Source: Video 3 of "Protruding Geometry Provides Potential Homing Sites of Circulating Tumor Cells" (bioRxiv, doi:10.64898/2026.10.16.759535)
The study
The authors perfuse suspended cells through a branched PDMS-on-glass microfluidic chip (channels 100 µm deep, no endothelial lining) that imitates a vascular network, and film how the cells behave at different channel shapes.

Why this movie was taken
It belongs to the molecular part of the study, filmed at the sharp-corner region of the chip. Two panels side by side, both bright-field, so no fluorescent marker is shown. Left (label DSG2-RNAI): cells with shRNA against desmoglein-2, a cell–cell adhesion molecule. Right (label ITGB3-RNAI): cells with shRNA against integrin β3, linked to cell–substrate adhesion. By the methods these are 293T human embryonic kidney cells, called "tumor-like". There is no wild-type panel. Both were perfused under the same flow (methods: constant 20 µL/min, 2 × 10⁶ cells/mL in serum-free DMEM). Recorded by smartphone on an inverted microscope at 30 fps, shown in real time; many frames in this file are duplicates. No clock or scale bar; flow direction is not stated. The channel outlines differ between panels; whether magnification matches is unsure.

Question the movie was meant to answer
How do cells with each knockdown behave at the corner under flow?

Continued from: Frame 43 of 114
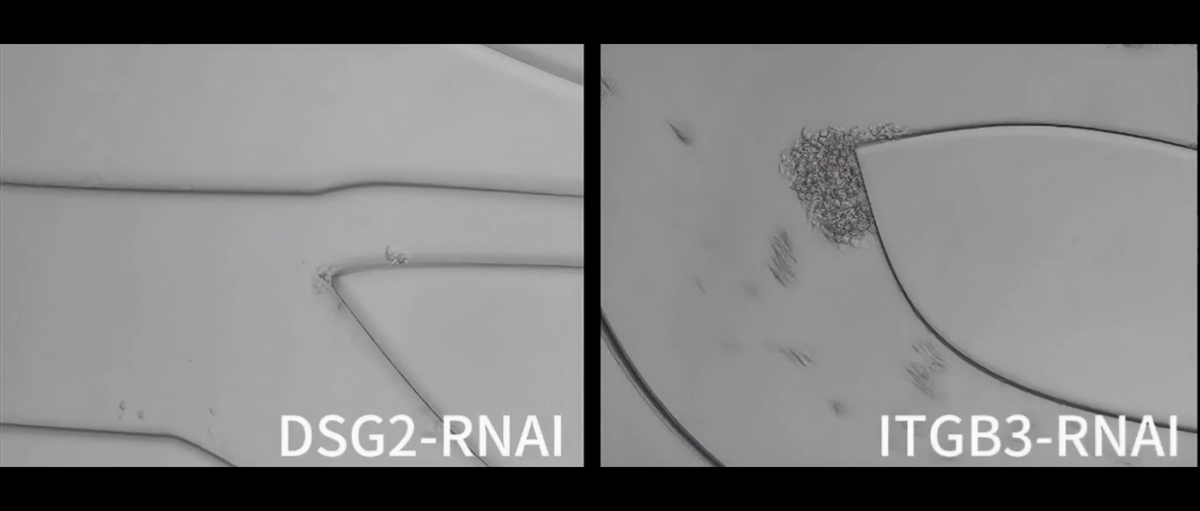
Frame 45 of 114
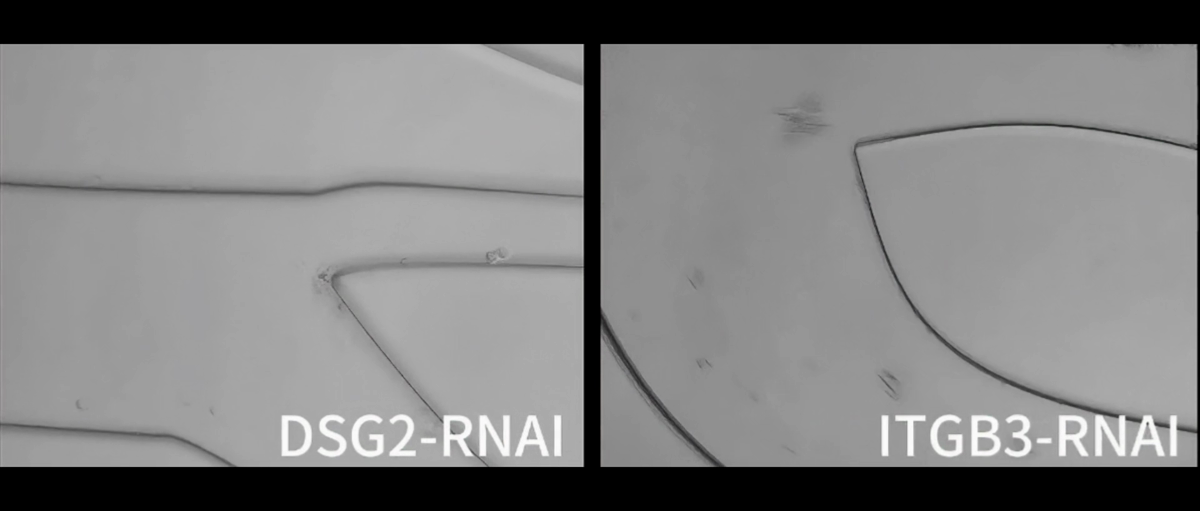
In the ITGB3 knockdown, the corner loses its whole aggregate: the tip and both walls go from thickly covered to bare between two neighbouring exposures, with almost nothing left behind. The mass was already slipping along the walls, so a cohesive clump with poor substrate grip could have let go whole, and its larger size would catch more drag. However, the DSG2 panel jumps at the same moment: its upper-wall pair, nearly still until now, is suddenly about eight cell diameters farther down the branch. Two separate channels changing abruptly together favors a gap in the edited clip, so the departure could have taken longer and run piecemeal. Reduced integrin β3 is only a candidate cause. A loose multicell clump is already approaching upstream of the tip.

In the DSG2 knockdown, the tip remnant holds while that pair has slipped or rolled downstream, if it is the same pair. Its contact was thus weaker than my frame 32 reading implied. This fits wall grip that varies from cell to cell and is strongest, or least tested, at the sheltered tip.

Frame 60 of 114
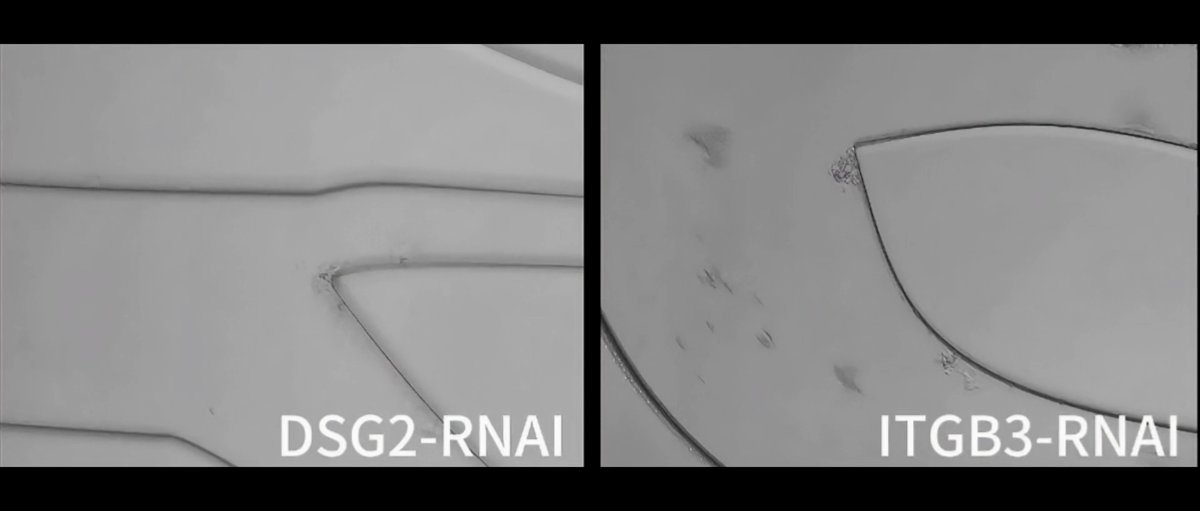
In the ITGB3 knockdown, the corner repeatedly catches clumps and lets them go. The bare tip gains a compact aggregate reaching onto the upper wall, is almost clean again by the next exposure, stays bare briefly, then gains another clump, now mainly on its lower side. A second small group touches the lower wall downstream. Near-clean release is therefore seen more than once, which makes it more believable for the large aggregate too, although gaps in the clip cannot be excluded. The clump's cells are sharp while held, so it is nearly still or moving slowly, probably stalled in slow flow and pressed on the tip. Contacts lasting roughly a tenth of a second leave little time for integrins to strengthen, so weak grip need not come from reduced integrin β3. The near-clean release does fit cells holding each other better than the wall.

In the DSG2 knockdown, the upper-wall pair creeps downstream and then disappears, confirming weak contact. Where it first lay, a small mark stays on the wall; it was already there before the large aggregate arrived, so it is a firmly stuck cell or a flaw in the wall. Loose multicell groups cross the lower side and leave without joining the tip remnant, which again persists. Blurred material skims the upper wall beside the tip, and only a faint part of it lingers by the mark.

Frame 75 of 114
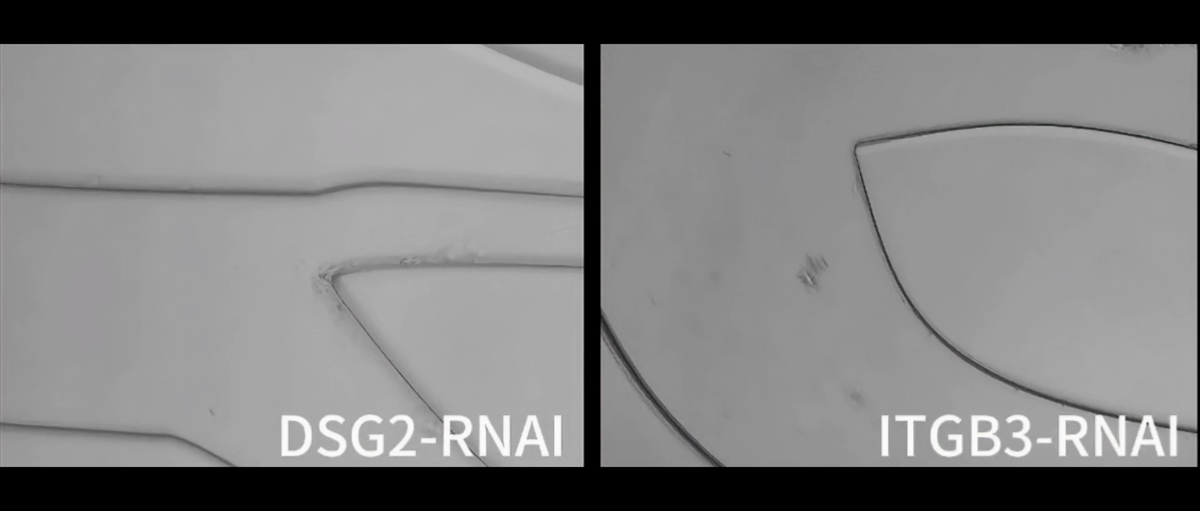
In the ITGB3 knockdown, cells fail to hold the wedge even as the supply thins. The tip clump is gone, and an elongated clump of similar cells then lies along the lower wall just downstream, before that wall empties too. The tip clump probably slid or rolled there under drag, its cells still joined, although a new arrival is possible. Its sharp cells lie beside a heavily streaked clump farther from the wall, as expected because fluid slows toward any wall. Sharp cells near the wall may therefore be moving slowly, and sharpness alone does not prove a firm hold. The tip then stays bare while few clumps pass, and the small one now approaching is still free.

In the DSG2 knockdown, the tip remnant persists, and faint, soft-edged material spreads along the upper wall downstream of it, past the small mark fixed there, although a loose group in the wide channel passes without visibly joining. Its front moves steadily away from the tip, showing slow creep under drag. It may be a thin row of out-of-focus cells, from near-wall arrivals or shed by the remnant. It could also include a strand of cell-derived material, because few rounded outlines are resolved. Earlier upper-wall cells crept away, so this hold may also be temporary.

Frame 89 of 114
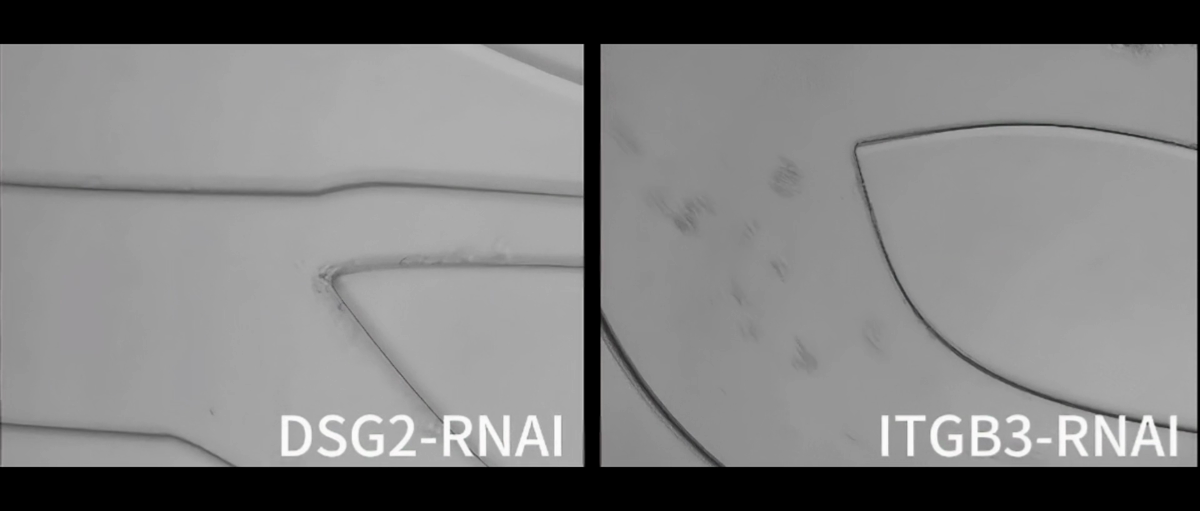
In the ITGB3 knockdown, cells reach the junction in pulses, and this time none stays on the wedge. One group of clumps sweeps through, the lumen almost empties, and a second group follows, so the thinning I noted at frame 75 was a lull. Cells probably aggregate or settle upstream and are released unevenly. A small, fairly sharp group comes close to the wall below the tip but is soon gone, showing at most a fleeting contact. Most clumps streak toward the lower branch, away from the tip, so the bare corner partly reflects where cells travel and is weak evidence for poor integrin-dependent grip. The clumps themselves remain cohesive in transit.

In the DSG2 knockdown, the tip remnant persists with almost no free cells passing. The upper-wall row nevertheless reaches farther downstream, favoring slow creep or shedding from the remnant over new arrivals. Its cells are therefore retained but probably not firmly anchored, while the tip remnant faces little challenge from incoming clumps.

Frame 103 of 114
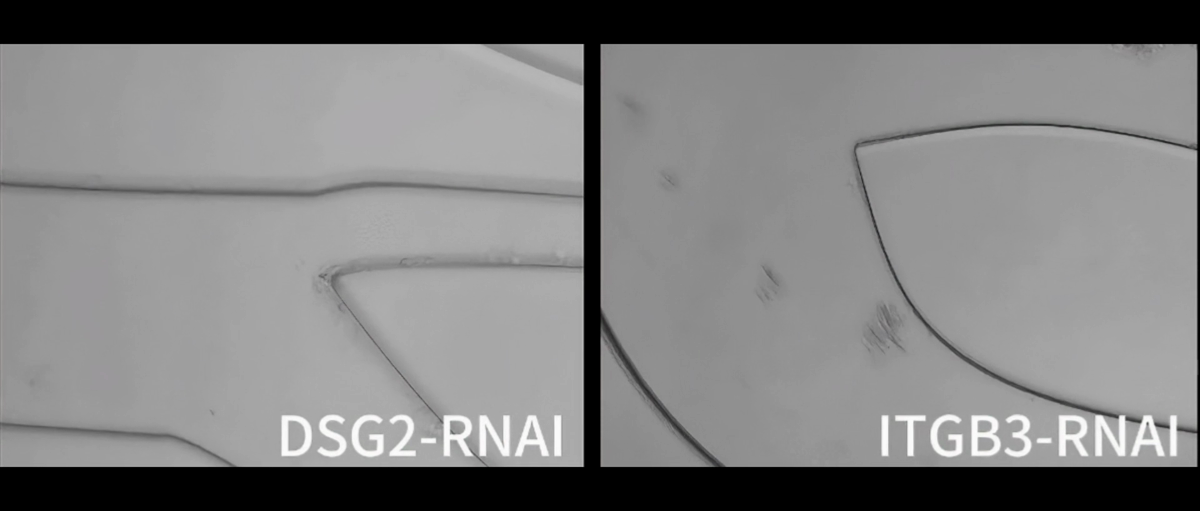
In the DSG2 knockdown, the material along the upper wall slides away while the cells at the tip keep their hold. It first creeps only slightly, then its middle and leading parts move downstream together by three to four cell diameters between exposures, so a clear stretch opens behind them. With almost no clumps arriving, steady drag probably moved these weakly held cells without collisions, supporting the loose anchorage I inferred at frame 89; a break in a strand that had joined them, or a short gap in the clip, could explain the sudden step. What stays nearer the tip is mainly the small mark that has been fixed there since early in the movie, with a flat, faint outline just downstream of it. The tip remnant sits where flow is slowest, so its persistence could reflect shelter as much as intact integrin β3.

In the ITGB3 knockdown, pulsed delivery continues and the tip stays bare. A compact clump passes just upstream of the tip, a larger one enters and is gone almost at once, the lumen empties, and a smaller group then heads toward the lower branch. A speck on the upper wall lasts only briefly. Even clumps passing near the corner are not retained, but without clear tip contact, these passages barely test adhesion. Their streaked cells still travel grouped, consistent with retained cohesion.

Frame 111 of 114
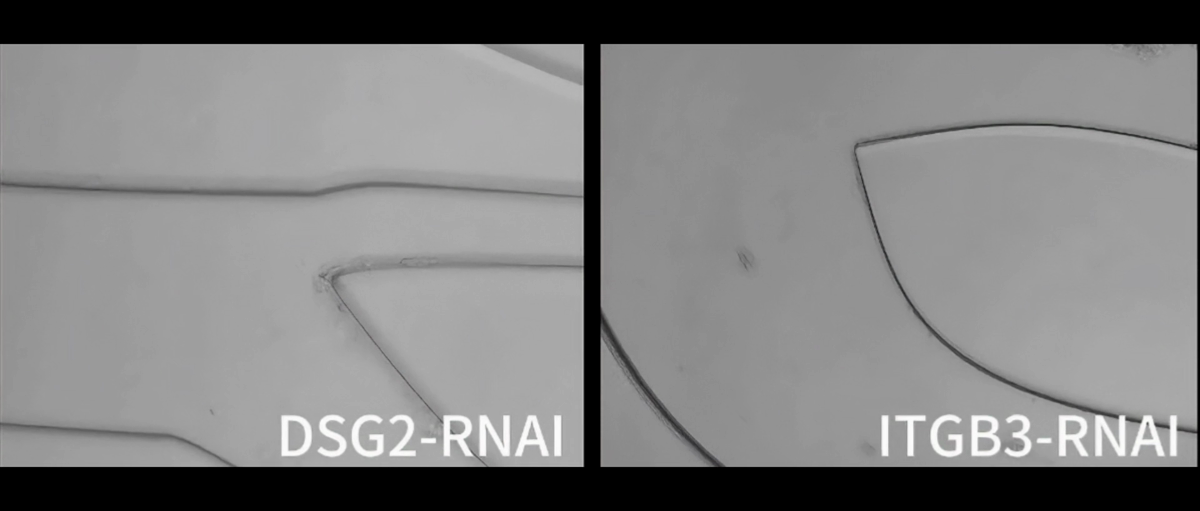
In the DSG2 knockdown, the loosely held cells on the upper wall are carried out of view down the branch, while the tip remnant keeps its place. The group that slid downstream shows a few rounded outlines farther along the wall and is then gone, still with almost no clumps arriving, so steady drag is again enough to move weakly held cells. The small mark nearer the tip and the flat outline beside it remain, but the mark was there before the large aggregate came, so it is a poor example of a survivor from this row. A faint new outline has appeared on the wall between it and the tip. The tip remnant has looked the same since the aggregate left. Flow should be slowest there, so shelter explains its survival at least as well as integrin β3, which all these cells should share if they have any.

In the ITGB3 knockdown, the supply dwindles and the tip stays bare. The earlier clumps leave, a smeared group appears upstream of the tip, and a clump, possibly the same one, is next seen in the lower branch. Only a small clump then remains in the lumen. Early retention followed by a bare corner remains compatible with cohesive cells gripping the wall poorly, but different corner shapes and no wild-type panel leave the molecular cause unresolved.

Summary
Flow, probably from the wide channel into the branches, carries 293T cells and preformed clumps onto a wedge where fluid slows. Clumps stay if wall contact and cell–cell links outlast drag. Times assume 30 fps; the file holds only about ten distinct exposures per second, some blended, and was probably edited, so they are approximate.

In the ITGB3 knockdown, a compact aggregate covers the tip by frame 5 (0.2 s). A thin layer on the upper wall keeps the same cells, while lumen-facing masses come, go and rearrange. From frame 27 (0.9 s) the mass creeps down the lower wall as a cohesive body, thickening by frame 43 (1.4 s). All of it is gone at frame 45 (1.5 s). Later clumps stop briefly at frames 51 and 60 (1.7 and 2.0 s), and the tip is bare from about frame 63 (2.1 s) to the end, though supply also dwindles.

In the DSG2 knockdown, a small group sits at the tip at the start. A large, loosely joined aggregate reaches the corner at frame 21 (0.7 s), and most has left by frame 27 (0.9 s). The tip remnant, now differently arranged, then stays unchanged to the end. A pair of cells and later a faint row along the upper wall creep downstream and leave the view.

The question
The movie answers partly. It shows how each population behaves, but not that the knockdown causes it. ITGB3-knockdown cells travel as clumps, lodge as a cohesive mass for about 1.3 s of screen time, slip, then are gone (frames 5, 43, 45); later clumps also leave almost cleanly (frames 51, 60). That fits cohesion with poor wall grip. DSG2-knockdown cells shed nearly all of a large aggregate but keep a small remnant (frames 21, 27, 111), which fits weaker cohesion with some wall grip. The authors' caption says accumulation is reduced in both relative to wild type, but no wild-type panel is shown here. Other differences could explain the contrast: corner shape, clump supply, and local flow, since passing cells are heavily smeared in the ITGB3 panel and nearly sharp in the DSG2 panel (faster flow or longer exposure). Knockdown efficiency is not shown, and HEK293 cells have been reported to lack β3 [PMC7391722]. There is one short recording per knockdown.

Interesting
1. DSG2-knockdown cells still form branching, multicellular aggregates (frame 18, 0.6 s). In pancreatic cancer cells, losing desmoglein-2 gives smaller clusters and less attachment in perfused liver [PMC11303515], but aggregation of a 293T-derived line depends on N-cadherin [PMC5936767], which could carry the clumping here. I am confident of the clumping but not of its cause; residual desmoglein-2 or DNA from dead cells remain possible. Test: measure knockdown, then compare clump size after DNase, calcium removal or N-cadherin blockade.

2. The ITGB3 aggregate thickens and slips along the walls before it disappears (frames 27–45). Added cells may increase drag until wall contact fails, so retention could have a critical size. I am fairly confident of the slipping, but not that the whole mass left at once: the DSG2 panel jumps at the same moment, which suggests a gap in the clip. Test: record uncut at high speed, deliver clumps of known size and vary flow, with wild-type controls.

3. In the DSG2 knockdown, tip cells stay put while material along the upper wall creeps and leaves with few incoming clumps (frames 69–108, 2.3–3.6 s). Sheltered flow may govern survival more than receptor level. The creeping material is soft-edged, so strands of cell-derived material could link the cells; the same authors describe a stretching, recoiling network in unmodified recordings, but nothing here labels one. Confidence is moderate for the pattern, low for its cause. Test: map near-wall flow with beads, label actin, matrix and DNA, and repeat with integrin-blocking antibody or a non-adhesive wall, using identical corners.

